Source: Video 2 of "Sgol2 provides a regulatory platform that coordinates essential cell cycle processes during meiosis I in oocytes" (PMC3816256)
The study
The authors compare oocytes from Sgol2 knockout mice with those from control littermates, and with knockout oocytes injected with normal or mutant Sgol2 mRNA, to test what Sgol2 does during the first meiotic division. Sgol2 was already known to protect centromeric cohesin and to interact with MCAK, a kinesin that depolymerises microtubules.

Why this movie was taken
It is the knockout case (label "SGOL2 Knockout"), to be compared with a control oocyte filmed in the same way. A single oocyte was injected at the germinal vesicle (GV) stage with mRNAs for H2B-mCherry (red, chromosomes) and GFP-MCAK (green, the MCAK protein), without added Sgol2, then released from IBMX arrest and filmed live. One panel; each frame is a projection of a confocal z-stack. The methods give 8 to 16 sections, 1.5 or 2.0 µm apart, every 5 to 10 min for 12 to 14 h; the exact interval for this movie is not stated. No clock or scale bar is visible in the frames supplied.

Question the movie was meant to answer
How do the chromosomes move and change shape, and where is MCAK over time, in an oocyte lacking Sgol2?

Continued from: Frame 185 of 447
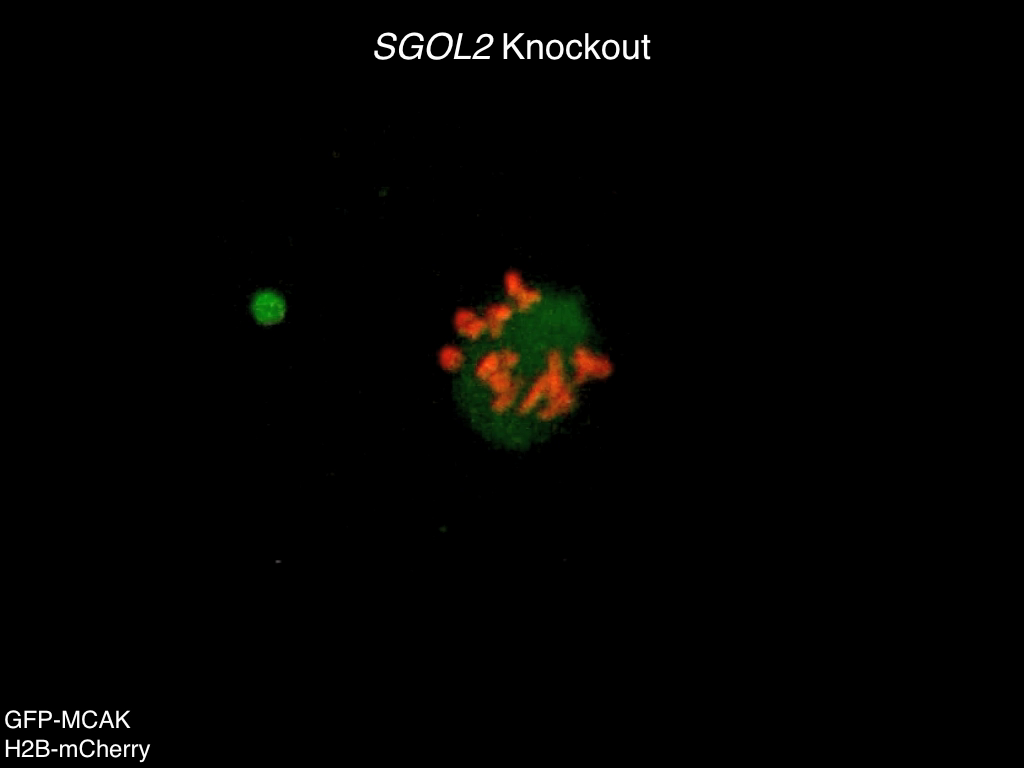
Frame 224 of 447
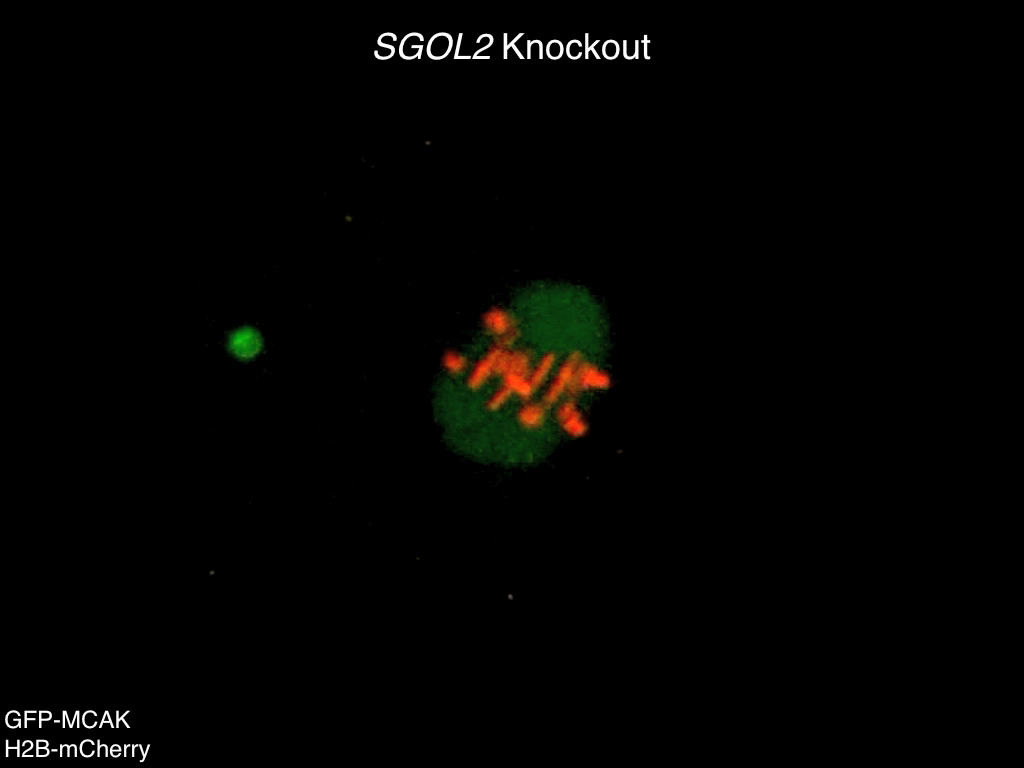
Most bivalents now appear to be under tension from opposite poles on a bipolar spindle. Early in the interval they became slender, roughly parallel rods along the long axis of the GFP-MCAK region, which itself lengthened and left two broad, chromosome-free ends. Rotation alone would hardly align so many bodies so consistently. The rods show no clear separation into homologues, so chiasmata and arm cohesin are probably still resisting the pull. The bivalents look strongly stretched, perhaps because poorly localised MCAK fails to moderate kinetochore pulling, but only the control can show whether this is excessive.

Congression is still incomplete. One compact bivalent appeared close to a pole, lingered there, then apparently moved to the edge of the equatorial band, suggesting that its attachment was corrected. Others remain rounded and unstretched at the rim.

GFP-MCAK stays diffuse across the spindle region. Even at the tips of stretched bivalents, where leading centromeres should lie, no distinct dots are visible, strengthening the case for poor centromeric recruitment without Sgol2.

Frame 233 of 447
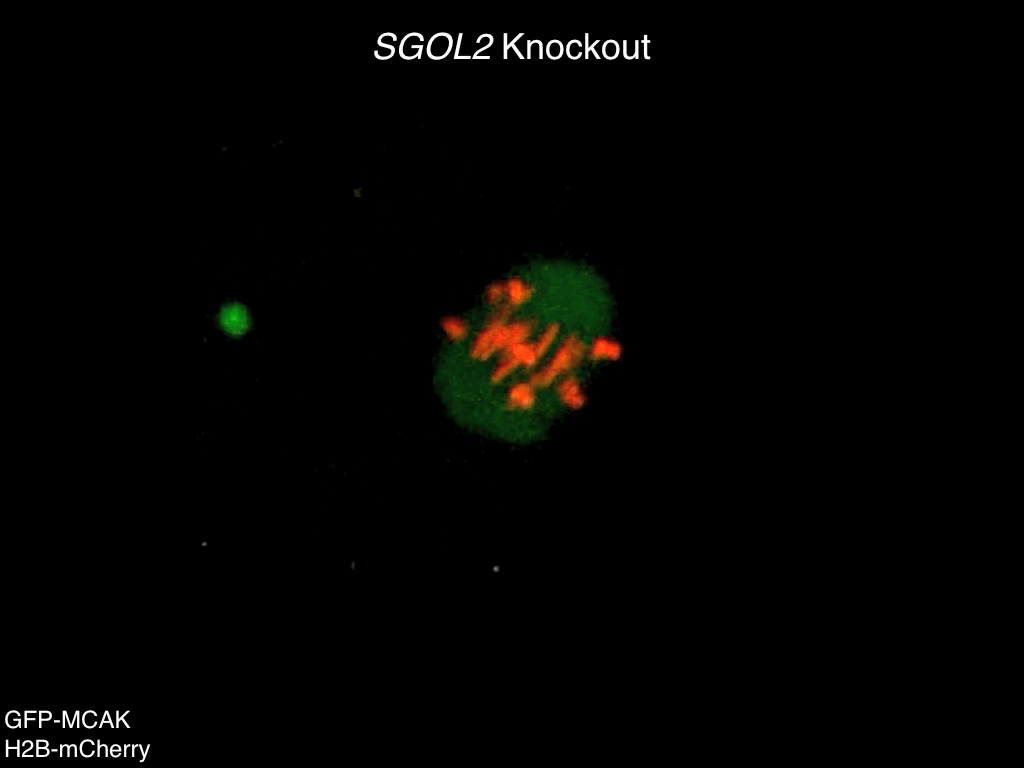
The oocyte now has two populations of bivalents: a central set held stretched on the spindle, and peripheral ones still changing position without joining them. The central rods keep their length and shared tilt, so their homologues are probably under steady opposing pull, with chiasmata still holding. The spindle region marked by GFP-MCAK barely changed size, and much of the apparent movement is drift shared with the cytoplasmic sphere.

Beyond that drift, a stubby bivalent at one end of the equatorial band has separated outward from the rods, and a rounded one has shifted slightly toward the nearer pole. On the opposite flank, a single compact body now appears as two. These could be the lobes of one turning bivalent or a second one exposed; homologue separation is not shown. Such unstretched bivalents probably lack stable biorientation, so alignment has stalled or slightly loosened at the edges.

GFP-MCAK remains diffuse, with no distinct dots at rod tips or on the outliers.

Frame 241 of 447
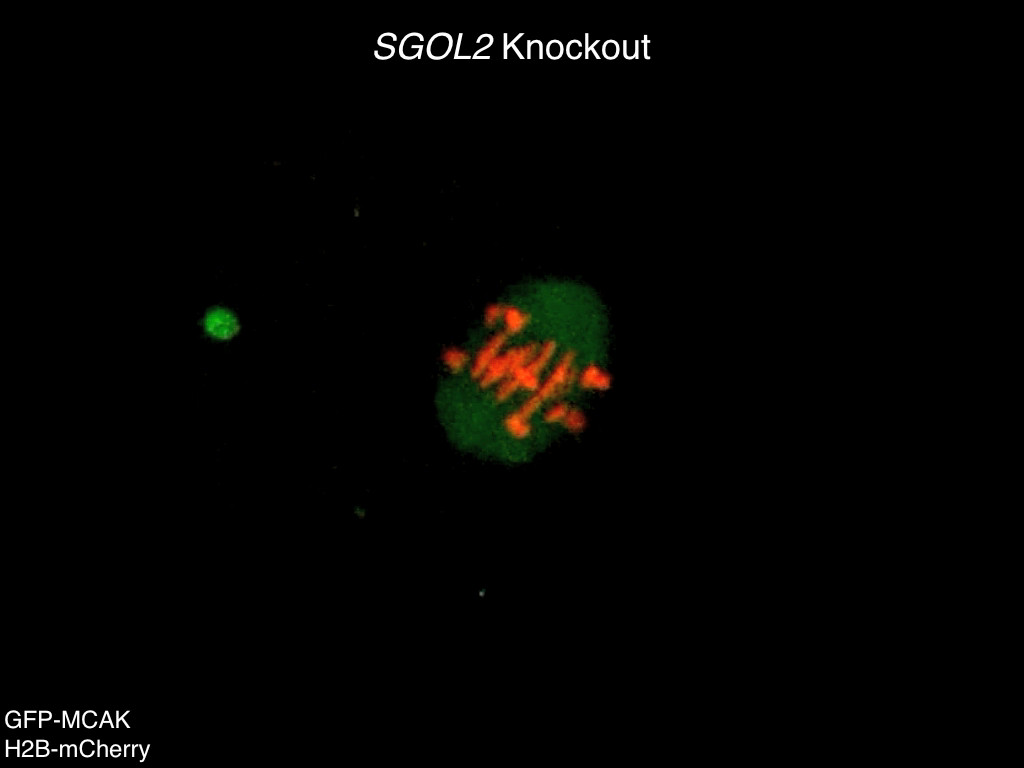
The central bivalents are still held between opposing poles, and their homologues look at least as strongly stretched as before. The rods are thinner and better separated, keep their shared tilt, and show no sustained gap at mid-length, so chiasmata and arm cohesin probably still hold. One rod now seems to reach the rounded body nearest a pole. That could be an extremely stretched bivalent, but a rod overlapping a separate, unaligned bivalent is as likely in projection.

The peripheral bivalents have not joined them. They shifted with the central rods and largely kept their places, although one at the band's edge turned so that its two lobes lie more across the spindle axis. On the opposite flank, the pair I noted now looks bridged, favouring two lobes of one bivalent. Stalled alignment suggests that unstable or faulty attachments persist.

GFP-MCAK stays diffuse in the spindle region, without centromeric dots on either population, so tension and orientation do not visibly change its recruitment.

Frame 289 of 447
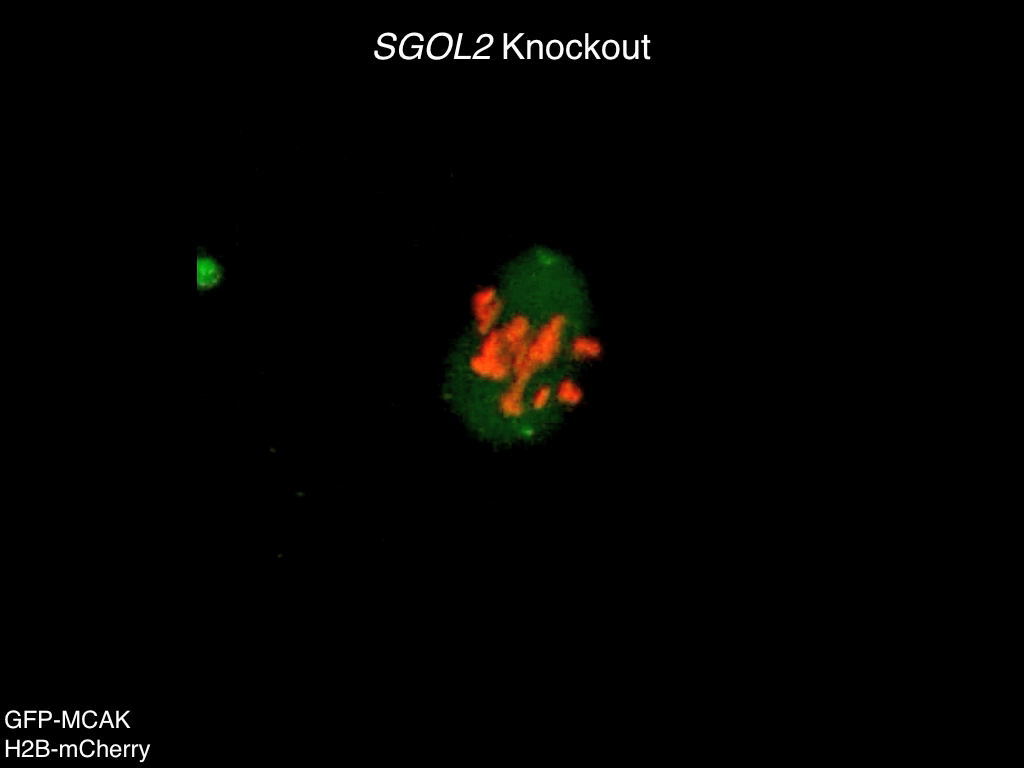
The spindle is maturing: its poles are becoming better defined while its chromosomes still fail to align fully. The GFP-MCAK region became slightly narrower without lengthening, and small GFP-MCAK foci, faint at first, grew clear at its two opposite ends. They probably mark microtubule-organising material gathering at the poles, where MCAK also localises in other cells. MCAK can therefore concentrate on this spindle, yet no distinct centromeric dots appear, whereas a control oocyte with a bipolar spindle and stretched bivalents carries clear ones at the bivalent ends. That makes a selective centromeric defect without Sgol2 more convincing.

The central bivalents remain parallel to the spindle axis, with no collective homologue separation. They look broader and more crowded late on, so tension may have eased, or rotation made them overlap. The rod reaching the near-pole body kept that link in most views, favouring one extremely stretched bivalent.

Alignment improved only locally: one flank bivalent joined the band late, while others stayed peripheral. The pair I called bridged separated again, then merged into one elongated body, so its identity remains uncertain.

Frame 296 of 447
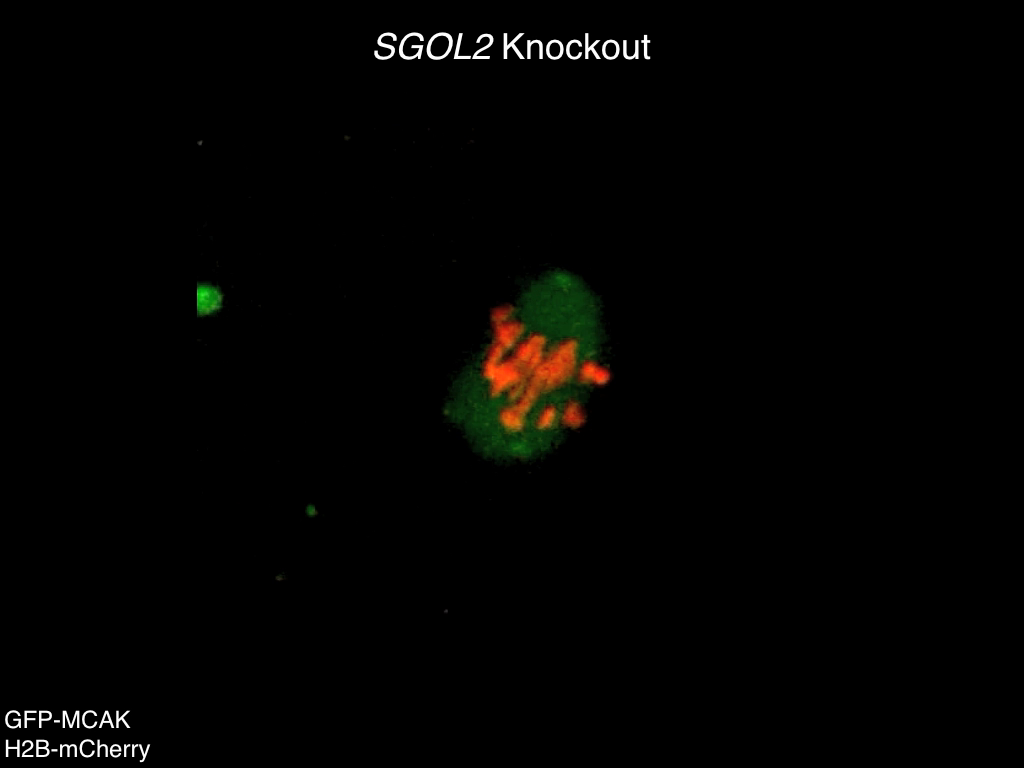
The spindle keeps its bipolar shape, and the oocyte remains stalled with its central bivalents under tension and several others unaligned. The central rods are more distinct again, with narrow gaps between them and a shared tilt along the spindle axis. The crowding I noted earlier was therefore probably overlap rather than lost tension. No gap runs across the band, so homologues have not separated together. Fine parallel strands now reach toward the body near one pole, so several stretched bivalents may overlap there, weakening my case for a single extreme one.

On the flank facing the cytoplasmic sphere, the elongated body has become two-lobed and now touches the band, either joining it or overlapping it in projection. The opposite outlier also shows two lobes and still lies across the spindle axis, so it probably lacks stable biorientation.

The GFP-MCAK pole foci are fainter and more diffuse, perhaps from a small focal shift. Centromeric dots remain absent.

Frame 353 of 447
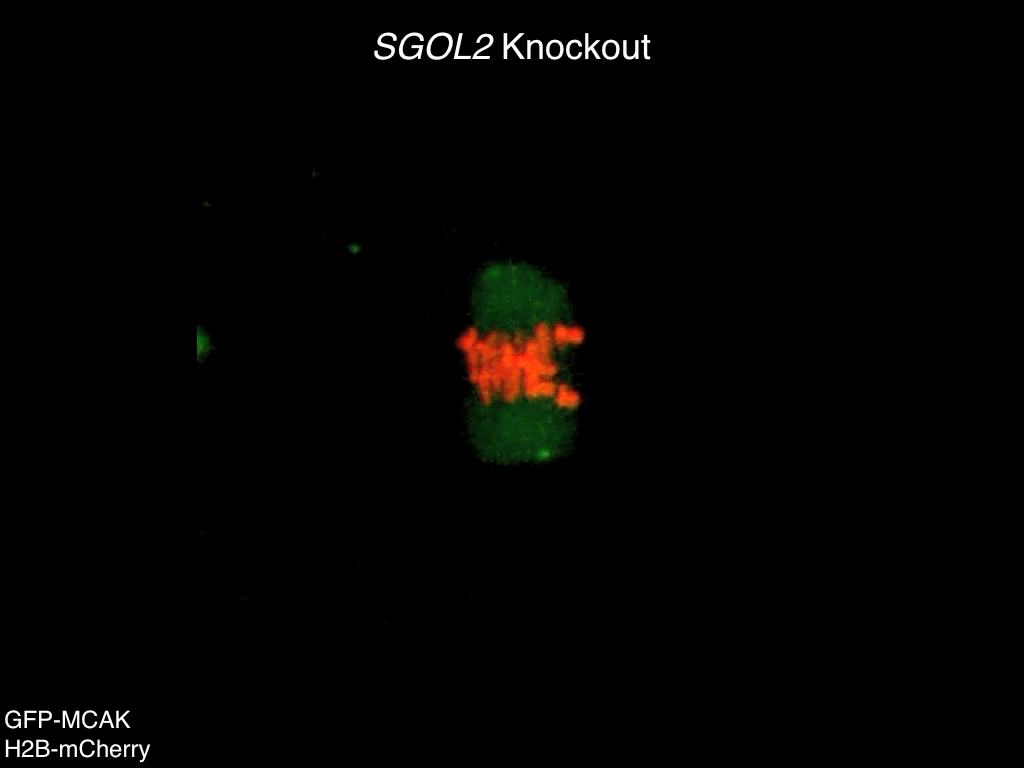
The oocyte is approaching a metaphase I arrangement, with most bivalents now gathered into a compact equatorial band. The bodies near one pole moved into the band early in the interval, so their attachments were probably corrected even without Sgol2. The rod linked to that pole was therefore more likely an overlap with unaligned bivalents, although shortening of one stretched bivalent remains possible. The cluster on the flank facing the cytoplasmic sphere joined late, as the spindle turned, so part of that change may be viewing angle.

The rods lie parallel to the spindle axis with no gap between homologues, so chiasmata probably still hold under tension. On the other flank, two bodies remain outside, at opposite edges of the band; the two-lobed one still lies across the axis and probably lacks stable biorientation.

The spindle now looks barrel-shaped with broad ends, as in normal metaphase I oocytes. GFP-MCAK marks it diffusely with small pole foci, but still no distinct centromeric dots, even on the aligned bivalents.

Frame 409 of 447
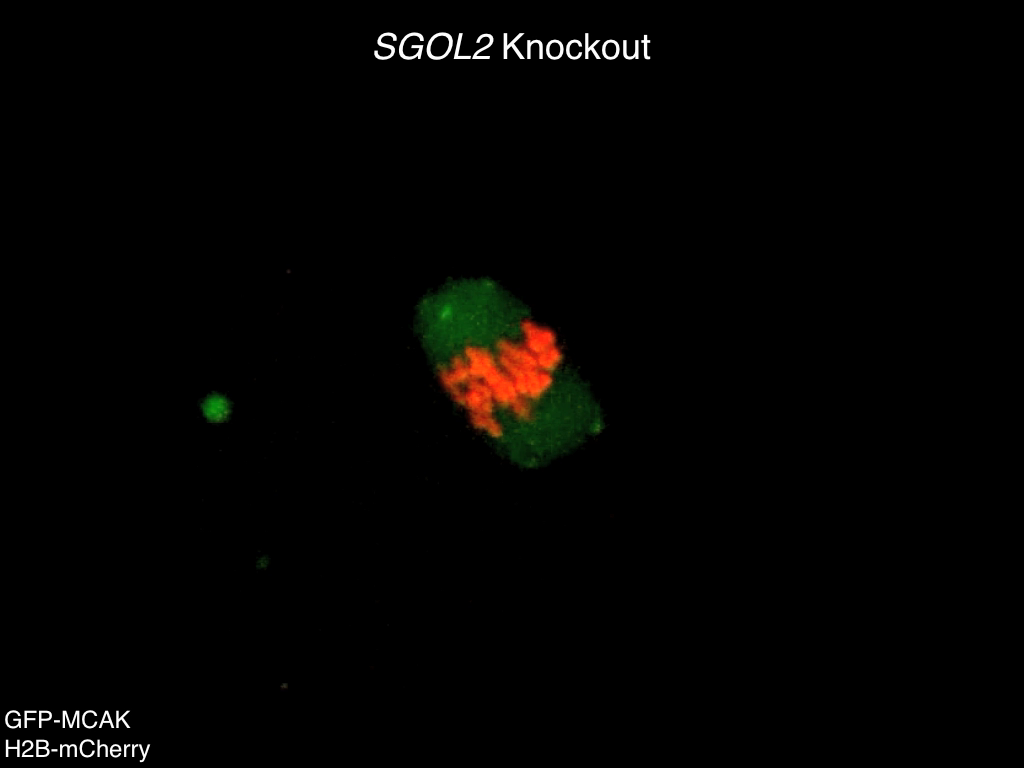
The oocyte is still held in metaphase I, with its homologues joined and under tension, while its spindle has turned. The turn came mostly in the first half of the interval and exceeded the shift of the spindle relative to the cytoplasmic sphere, so the spindle probably rotated within the cytoplasm as well as with the whole cell. The bivalents turned with it and kept their alignment along its axis, as expected if kinetochore fibres hold them to both poles.

Several bivalents facing the sphere reached toward one pole early on, then drew partly back. This could be oscillation under unequal pulling, or overlapping rods revealed by the turn. The two outliers on the opposite flank moved closer together and now merge with the band's edge, so congression may be nearly complete. No gap crosses the band, so anaphase has not visibly begun.

GFP-MCAK still fills the spindle, with foci near its poles but no distinct centromeric dots, so late alignment has not brought visible recruitment.

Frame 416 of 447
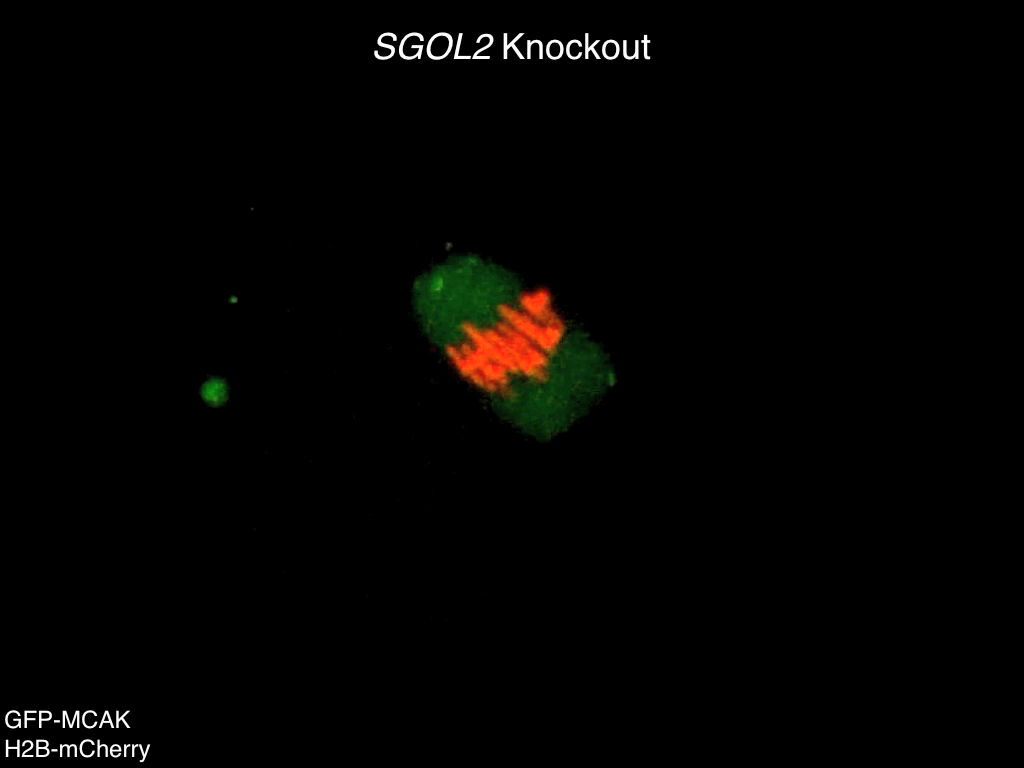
The bivalents are now held in their most ordered metaphase I array so far, with the homologues under opposing pull but still joined. The stretched rods run side by side along the spindle axis with narrow gaps between them. The sphere-facing bivalents that reached toward one pole have drawn back into the band. Rebalanced pulling on their two kinetochores probably explains this, although a slight turn of the spindle could also line the rods up in view. Lengthwise gaps separate neighbouring bivalents, but no gap crosses the band, so arm cohesin probably still holds and anaphase has not visibly begun.

Congression is less complete than I suggested last time: on the opposite flank, a compact, heart-shaped body stands out again at the edge of the band. It looks less stretched than the rods and may still lack stable biorientation.

GFP-MCAK keeps its diffuse spindle signal and pole foci, and even the exposed rod tips show no distinct centromeric dots.

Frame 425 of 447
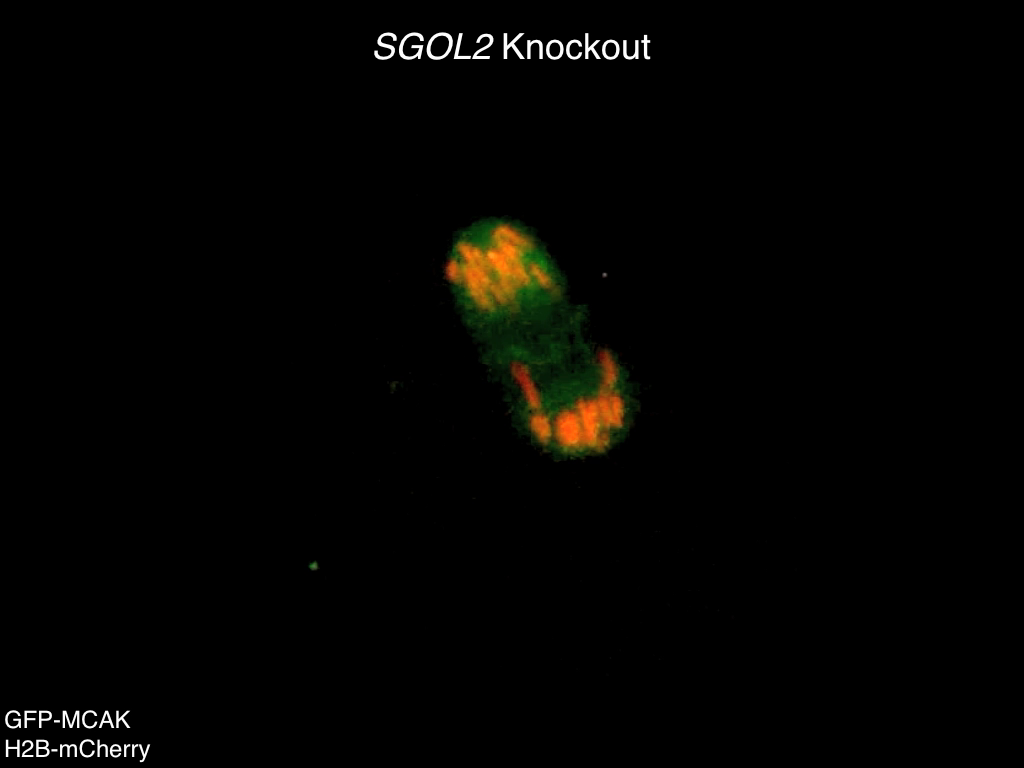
Separase has probably been activated, because the oocyte has entered anaphase I: within a single imaging interval, the band of joined bivalents has become two chromosome groups near opposite ends of a longer spindle. After the long metaphase hold, such a rapid, collective split implies that the chiasmata released together once arm cohesin was cut.

Segregation looks untidy. In one group, a long, thin strand trails toward the midzone on each flank while the other chromosomes form a compact row; the opposite group is a broad bundle of parallel rods. The strands could be lagging chromosomes held back by attachment to both poles, or stretched arms slow to disengage. Earlier misalignment makes faulty attachments plausible, but the heart-shaped body cannot be traced into either strand. Without Sgol2, sister centromeres may also lose cohesion now, though single chromatids cannot be resolved.

GFP-MCAK is weaker in the midzone and overlaps the chromosomes more, probably because they now lie within the polar regions, where it was already strong. No discrete centromeric dots appear, but this no longer tests Sgol2: in the control, centromeric GFP-MCAK also fades once the groups have moved apart, and in mouse spermatocytes MCAK leaves centromeres late in meiosis I (PMC2652116). No polar body is evident yet.

